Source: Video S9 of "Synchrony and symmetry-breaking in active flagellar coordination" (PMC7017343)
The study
The author compares how single-celled algae with 2, 4, 8 or 16 flagella move and coordinate them, using high-speed light microscopy of free-swimming and pipette-held cells.

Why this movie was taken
It shows Pyramimonas octopus, a unicellular alga with eight flagella, swimming freely. Its swimming is highly three-dimensional, and all eight flagella can be told apart at once only while a cell swims into or out of the focal plane, so such short passages were recorded and the flagella tracked by hand. No genetic change or drug treatment is mentioned. The movie is a single greyscale panel; no fluorescent marker is described. The printed clock is in milliseconds, from 0 to 594 ms in the last usable frame. A scale bar is at top right; its length is not stated in the text available. The numbering of flagella used in electron microscopy cannot be assigned from light microscopy.

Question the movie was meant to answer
How do the individual flagella of a freely swimming cell move relative to one another over time?

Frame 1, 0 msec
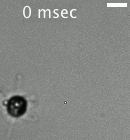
The swimmer is a single *Pyramimonas octopus* cell, a green alga driven by eight flagella that arise together from a pit at its anterior end. From other work, each flagellum contains a microtubule axoneme bent by ATP-powered dyneins, and contractile and striated fibres link the basal bodies inside the cell. Eight flagella crowded around one pole can influence each other through the water, but those internal links give the cell a more direct way to set which flagella beat together, in sequence or not at all. Such timing matters because, at this scale, viscosity stops the cell from coasting, so thrust and steering at each instant depend on which flagella are moving. The movie asks what phase order the flagella keep during free swimming.

At this moment the cell body is rounded and strongly refractile, and faint flagella reach outward on several sides, which suggests that we are looking roughly along its long axis. Most of the flagella lie outside the focal plane, so only a few blurred stretches can be made out and all eight cannot be counted. The cell is probably swimming obliquely through the focal plane, but a single frame cannot show whether its flagella are beating, or in what order.

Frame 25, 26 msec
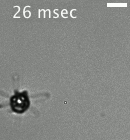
The flagella are beating in sequence around the cell: bends emerge at the body edge and lengthen outward into extended flagella. On one side, new short bends appear at successive positions about 4 to 5 ms apart, moving anticlockwise in this view, while a similar sequence runs on the opposite side. Roughly opposite flagella therefore seem to be at similar stages, with neighbours offset. The bright inclusions in the body turn by only about 12° over the same time, so whole-cell rotation cannot explain this progression.

Much of the arrangement at 2 to 4 msec, including the ring-shaped tip of the top flagellum, is back by 24 to 26 msec with the crown turned slightly anticlockwise. One beat therefore lasts about 22 ms, or 45 Hz, although barely more than one beat has been seen. The basal-body fibres probably help hold this order, although hydrodynamic coupling is not excluded. The cell moves only a fraction of its diameter sideways, consistent with much of its travel being along the optical axis. More flagella are coming into focus, but eight still cannot be counted.

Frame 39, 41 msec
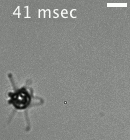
The flagella keep up an orderly rotary wave, and its structure is now clearer: those on opposite sides of the cell appear to act as partners, each pair running about 5 ms ahead of the next. As one flagellum straightens near the top, a folded one extends from the lower left (31 to 36 msec). By 39 msec the next two positions anticlockwise, upper left and lower right, are extended while the first pair fades out of focus, and the right-hand hairpin and left-hand stubs follow. Four pairs spaced roughly a quarter-beat apart fit the 22 ms period. In side views of other cells of this species, forward swimming also uses breaststroke beating by diametrically opposed pairs (PMC7616082).

Each folded flagellum opens by moving its bend outward, probably late recovery, and the straight stage probably begins the power stroke. Staggering the pairs would spread thrust through the cycle while balancing most of the sideways forces. At 41 msec up to eight flagella may be visible, if the two left stubs are separate flagella rather than limbs of one fold.

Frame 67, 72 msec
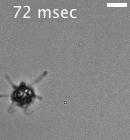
The cell sustains its anticlockwise rotary wave through more than another beat, with roughly opposite flagella still paired. Extended flagella stand at the upper right and lower left at 51 msec, at the top and bottom by 57, and toward the upper left and lower right by 62 to 64; by 72 an extended flagellum stands at the upper right again. The wave has therefore gone about half a turn in one beat, as expected if opposite flagella share a phase and successive pairs follow about 5 ms apart.

The recurrence keeps the period near 22 to 23 ms, or about 44 Hz, so the beat is steady so far. Crown and inclusions turn together by about 15° per beat, a slow body roll. The upper-right hairpin at 47 msec becomes a single line with a dark end by 51, so some flagella I called straight may be folds seen edge-on, weakening their assignment to the power stroke.

Such regularity favours stable coupling, probably through basal fibres, but cannot identify it. Seven or eight flagella are distinguishable at 62 msec.

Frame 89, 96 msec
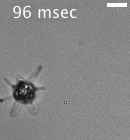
The cell completes another beat with the same ordered rotary wave. Its flagella again stand much as they did at 72 msec, giving a period of about 21 to 24 ms, or 40 to 48 Hz.

Each flagellum repeats one sequence in turn: at the top, a loop at 76 msec becomes a dark-tipped shaft by 84, while at the bottom a dark tip at 80 gives way to a plain straight flagellum at 84 and a short stub at 89. The dark tip is probably the bend seen end-on as it nears the tip, so the plain straight stage likelier marks the start of the power stroke.

Opposite partners are not quite simultaneous, differing by up to about 4 ms; a real lag or a tilted cell axis could explain this. The flagellar crown and inclusions have both turned roughly 10 to 15° anticlockwise, suggesting slow body rolling, far too slow to account for the wave. About seven flagella are distinguishable at once.

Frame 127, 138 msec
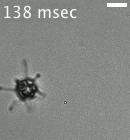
The cell completes about two more beats with its flagellar order unchanged, while rolling steadily about its long axis. Each flagellum returns to a similar stage about 22 ms later, but its attachment point has moved some 16 to 17° anticlockwise: much of the arrangement at 103 msec recurs near 125, 110's at 132 and 117's near 138. That puts the beat near 45 Hz. Crown and inclusions together turn roughly 30 to 35° in 42 ms, about two revolutions per second, so the cell rolls once in some 22 beats. Within each beat an extending flagellum also swings clockwise relative to the body. A sideways component of this kind could produce the torque that the body balances by turning the other way; in *Chlamydomonas*, a persistent nonplanar beat drives a roll of 1 to 2 turns per second (PMC7617974).

Opposite flagella are still only loosely paired: both are dark-tipped at right and lower left at 117 msec, yet at 124 the lower one is dark-tipped while its upper-right partner is plain. Persistence of the order during rolling argues that it is fixed to the cell's basal apparatus, though how it is coupled remains unseen.

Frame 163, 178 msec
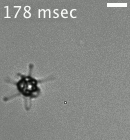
The cell completes two more beats with its rotary wave intact and still running anticlockwise. Much of the arrangement at 145, 151 and 158 msec returns about 22 ms later, at 167, 173 and 180, so the beat stays near 46 Hz. Each time the crown has turned roughly 16° further, so the body still rolls about twice per second.

Pairing is mixed. Opposite flagella look matched at top and bottom at 145 msec. At 158, however, a dark-tipped left flagellum faces a faint, plain one, and this mismatch recurs a beat later at 178 to 180. It therefore seems a stable feature of the swimming cell, either a fixed phase lag within that pair or a tilted axis, rather than random slippage.

Folds on the right and lower sides often open into wide hairpins, while those at the top and left mostly end in dark tips. This supports both the dark tip as a bend seen edge-on and some tilt of the cell. Holding the order over repeated beats again favours stable coupling, without showing whether it is mechanical or hydrodynamic.

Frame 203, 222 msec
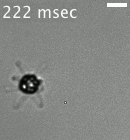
The cell completes two more beats with its anticlockwise wave unbroken, even as it swims out of the focal plane. Flagellar arrangements at 178, 185 and 192 msec return at 199, 207 and 214, and much of the first recurs again at 222. The beat therefore lasts about 22 ms (near 45 Hz), and the crown turns some 10 to 20° each time, so rolling continues at roughly two revolutions per second. The flagella fade because of defocus and show no sign of slowing.

Pairing stays partial. Dark-tipped left and right flagella match at 192 msec, but at 185 a long hairpin on the right faces only a stub on the left, and this recurs at 207. The upper-right flagellum opposite the lower-left dark tip is a faint loop at 199, so the "plain" partner at 178 may have been a blurred fold, which weakens that evidence for a phase lag. Foreshortening in a tilted cell remains possible, but the mismatch is repeatable, so the flagella are probably holding fixed phase offsets.

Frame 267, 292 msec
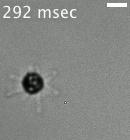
The cell keeps its beat and its roll going as it swims further from focus. The arrangement at 222 msec returns near 244, 266 and 288, and that at 234 near 256 and 278, so the beat lasts about 22 ms (46 Hz) and has not slowed. The bright inclusion and the crown both turn about 50° anticlockwise between 222 and 292 msec. The rigid roll therefore stays at about two revolutions per second, some 16° per beat.

The wave can still be followed. A dark tip emerges at the left by 244 to 249 msec, the next appears at the lower left by 253 to 257, and a matching sequence runs on the upper right, so it still moves anticlockwise.

Pairing remains mixed. The upper-right and lower-left flagella end in matching tips at 257 and 280 msec, whereas a right-hand fold faces a plainer left flagellum at 234 and 257. This again suggests stable offsets probably set by basal coupling. Tips turn from dark to bright as focus shifts, so tip brightness alone no longer marks beat stage.

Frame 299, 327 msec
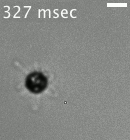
The cell carries its rotary wave through about one and a half more beats, and the wave still runs anticlockwise. The most extended flagellum on the upper side stands near the top at 297 msec, at the upper left at 304 and at the left at 310. The next round begins on the right at 310 and passes the upper right (315), top (322) and upper left (327). One flagellum shows the stages behind this: a tight loop at the body edge at 310 msec gives way to a tip farther out at 315 and a long shaft by 322, so opening from the fold probably takes about half a beat.

The arrangement at 304 returns near 326, a 22 ms beat (45 to 46 Hz), unchanged from before. The crown has turned about 15°, and the inclusions keep pace, so the roll stays slightly under two revolutions per second. Left and right match at 310, but the long upper-left flagellum at 327 faces a shorter, fainter one. Pairing therefore remains partial, although defocus limits this comparison.

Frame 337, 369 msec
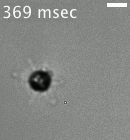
The cell makes two more beats with its phase order held, and its roll is steady or a little slower. Flagellar arrangements at 327, 334 and 341 msec return about 22 ms later, giving a beat of about 45 Hz. Over the two beats the crown turns roughly 28° anticlockwise with the inclusions, about 14° per beat or 1.8 revolutions per second, against some 16° per beat earlier.

The most extended flagellum again moves anticlockwise, from the right at 334 msec to the upper right at 341 and near the top at 348. Near the top, a tight dark loop at the body edge (334) reappears at 355 after turning with the body, probably a flagellum folded close in recovery.

The upper-right and lower-left flagella extend together at 341 and again at 363, while the long upper-left one faces a fainter partner at 327 and 348. The same mix recurring each beat fits offsets fixed to the basal apparatus, though defocus and tilt could exaggerate the mismatch.

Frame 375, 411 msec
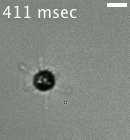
The cell makes two more beats with its phase order held. The patterns at 369, 376 and 383 msec return about 22 ms later, so the beat stays near 45 Hz. The crown turns about 28° anticlockwise over the two beats, roughly 1.8 revolutions per second, so neither beat nor roll has changed appreciably.

Left and right flagella extend together at 376 and around 396 to 398, then top and bottom at 383 and 404. A tight loop at the top (396) becomes a long shaft by 404 while the upper-left flagellum is still folded; that one extends by 411, so the wave still runs anticlockwise. Opposite flagella are therefore close to in phase, but tips here are pale and blurred, so lags of a few milliseconds within a pair cannot be judged and some earlier mismatches may reflect focus or tilt. These repeats still cannot separate basal-fibre coupling from hydrodynamic coupling.

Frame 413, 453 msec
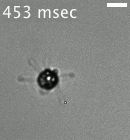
The cell makes about two more beats with its phase order held, and opposite flagella can now be paired more clearly. The arrangements at 411, 417 and 425 msec return about 22 ms later, a beat of 44 to 45 Hz. Crown and inclusions turn about 28° anticlockwise over the interval, still a little under two revolutions per second.

The left flagellum, a dark spot close to the body at 446, reaches out as a tipped shaft by 453, while the lower-left one now lies folded near the body, so the wave still runs anticlockwise. That opening takes about a third of a beat, faster than my earlier half-beat estimate.

Left and right flagella match at 453, as do the folded upper-right and lower-left ones. The match is not exact: at 451 the left flagellum reaches far out while the right one is still a shorter fold, so the left leads by perhaps 2 ms. Partners are near in phase, and basal fibres probably hold the pairing, although the coupling remains unseen. Seven flagella are distinguishable.

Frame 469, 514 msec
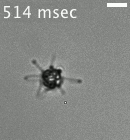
The cell completes nearly three more beats, and as its crown comes into focus, eight flagella resolve into four opposite pairs at staggered stages. At 483 msec the upper-right and lower-left flagella are extended with dark tips. Anticlockwise from each lies a half-open hairpin, then a dark knob folded against the body, then a faint shaft probably passing out of focus. The same four stages appear at about 504, after the crown has rolled further.

The hand-over can be followed directly: a dark tip stands at the top at 466 msec, the upper left at 471, the left at 476 and the lower left at 482, so the wave runs anticlockwise with pairs about a quarter-beat apart. Partners are near in phase but not simultaneous. One member of each pair leads the other by some 2 to 3 ms, in the same order beat after beat, and the lags have the same sense as before the body rolled round by more than half a turn. That favours real offsets fixed to the cell over a tilted view.

The beat is about 22 ms (45 to 46 Hz), and the crown rolls some 14° per beat. Basal-fibre coupling remains likely but is not seen directly.

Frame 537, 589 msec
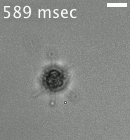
The cell keeps beating and rolling as it swims out of the focal plane, so most flagella are lost to view while those still visible keep cycling. Its body blurs, and dark flagellar tips become rings by 552 msec and bright spots by 577, an effect of depth rather than a change in the flagella.

Much of each arrangement recurs about 22 ms later, turned about 14 to 15° anticlockwise, so the beat stays near 45 Hz and does not slow as the cell leaves focus. The wave also keeps its direction: an extended flagellum stands at the upper right at 522 msec, the top at 532, the left at 542, the lower left at 546 and the bottom by 549 to 552.

Left and right flagella extend together at 539. At 552, the upper-left flagellum and its lower partner reach equally far, but one ends in a ring and the other in a dark spot, either because a tilted cell holds them at different depths or because one leads slightly. Pairing therefore probably persists, though by 589 too few flagella remain visible to test it.

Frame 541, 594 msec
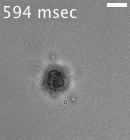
The cell is still passing its beat from flagellum to flagellum as the movie ends, and the wave still runs anticlockwise. At 589 msec the bottom flagellum reaches out with a bright tip; over the next 3 ms that tip fades and draws in to a dark bump at the body edge. Meanwhile its lower-right neighbour changes from a faint spot to a short hairpin (591) and then to a bright tip by 594, probably as its bend turns edge-on. This hand-over takes about 5 ms, close to the quarter-beat offset seen at 483, and body roll over so short a time is only about 3°.

The top flagellum's tip also brightens by 594, but it lies about 140° from the lower-right one, not directly opposite, so pairing is untestable here. The order thus holds to the last frame even though only three or so flagella can be seen, while the coupling itself remains unseen.

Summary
This *Pyramimonas octopus* cell swims by beating eight flagella around its anterior pole in a repeating order. Each flagellum folds close to the body, opens through a hairpin and extends, probably finishing recovery before its power stroke. The wave runs anticlockwise in this view from the first beat to the last. The beat is strikingly steady, about 22 ms (45 Hz), varying only between about 21 and 23 ms over some 27 beats, with no slowing as the cell leaves focus. Meanwhile the body rolls anticlockwise at just under two revolutions per second, a little over one turn in all and far too slowly to produce the wave.

Opposite flagella act as near-synchronous pairs, seen best at 483 to 504 msec, when all eight resolve at four staggered stages. In other recordings of this species, forward runs use breaststroke beating by opposed pairs and are interrupted by brief shocks and long stops (PMC7616082); neither a shock nor a stop occurs here. Staggering probably smooths thrust while opposite partners balance most sideways forces. Basal fibres probably hold the order. In *Chlamydomonas* the inferred basal coupling is about ten times stronger than hydrodynamic coupling (PMC11098555), but neither could be tested here.

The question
The movie largely answers this. Successive flagella follow on average a quarter-beat apart (about 5.5 ms), anticlockwise, so the wave crosses half the crown per beat and two full cycles of phase fit around the cell. Frames at 51 to 72, 297 to 327 and 466 to 482 msec show the wave passing from flagellum to flagellum, and 483 and 504 show all four pairs. No slip was seen where flagella could be followed one by one, at about 35 to 230 and 445 to 555 msec.

Partners are close to in phase but not exact. Once the roll is allowed for, one of each pair leads by about 2 to 4 ms, with the same sense in both of those periods. Most of the mismatches seen at 96 to 207 msec are therefore probably real. Individual phases during the defocused middle, the viewing direction and the coupling mechanism were not obtained. One cell cannot show how general the pattern is.

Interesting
First, the spacing around the crown is uneven. One gap between neighbours takes about 9 to 10 ms, and the gap opposite it only 3 to 4, both early and late, while most others take about 4 to 7. Because these gaps travel with the body through more than half a turn, a view tilted in one fixed direction cannot explain them, although a tilt that turns with the cell could. Confidence is moderate. They may reflect differences of age or attachment among the basal bodies; tracking the same flagella relative to the eyespot would test this.

Second, the body rocks sideways once per beat, by about 2% of its diameter, along a direction that turns with the cell. Opposite strokes therefore do not cancel completely, as unequal timing within pairs would predict. The rocking is fairly certain, the cause is not. Simulations using the measured lags could test it.

Third, each extending flagellum swings clockwise relative to the body while the body rolls anticlockwise, about once per 23 beats. A sideways stroke component could supply the torque, as a nonplanar beat does in *Chlamydomonas* (PMC7617974). The opposite senses are fairly certain, the cause is not. The cell also drifts out of focus and back while its sideways path curves, which could be part of a helix, but refocusing could contribute. Three-dimensional tracking would test both.

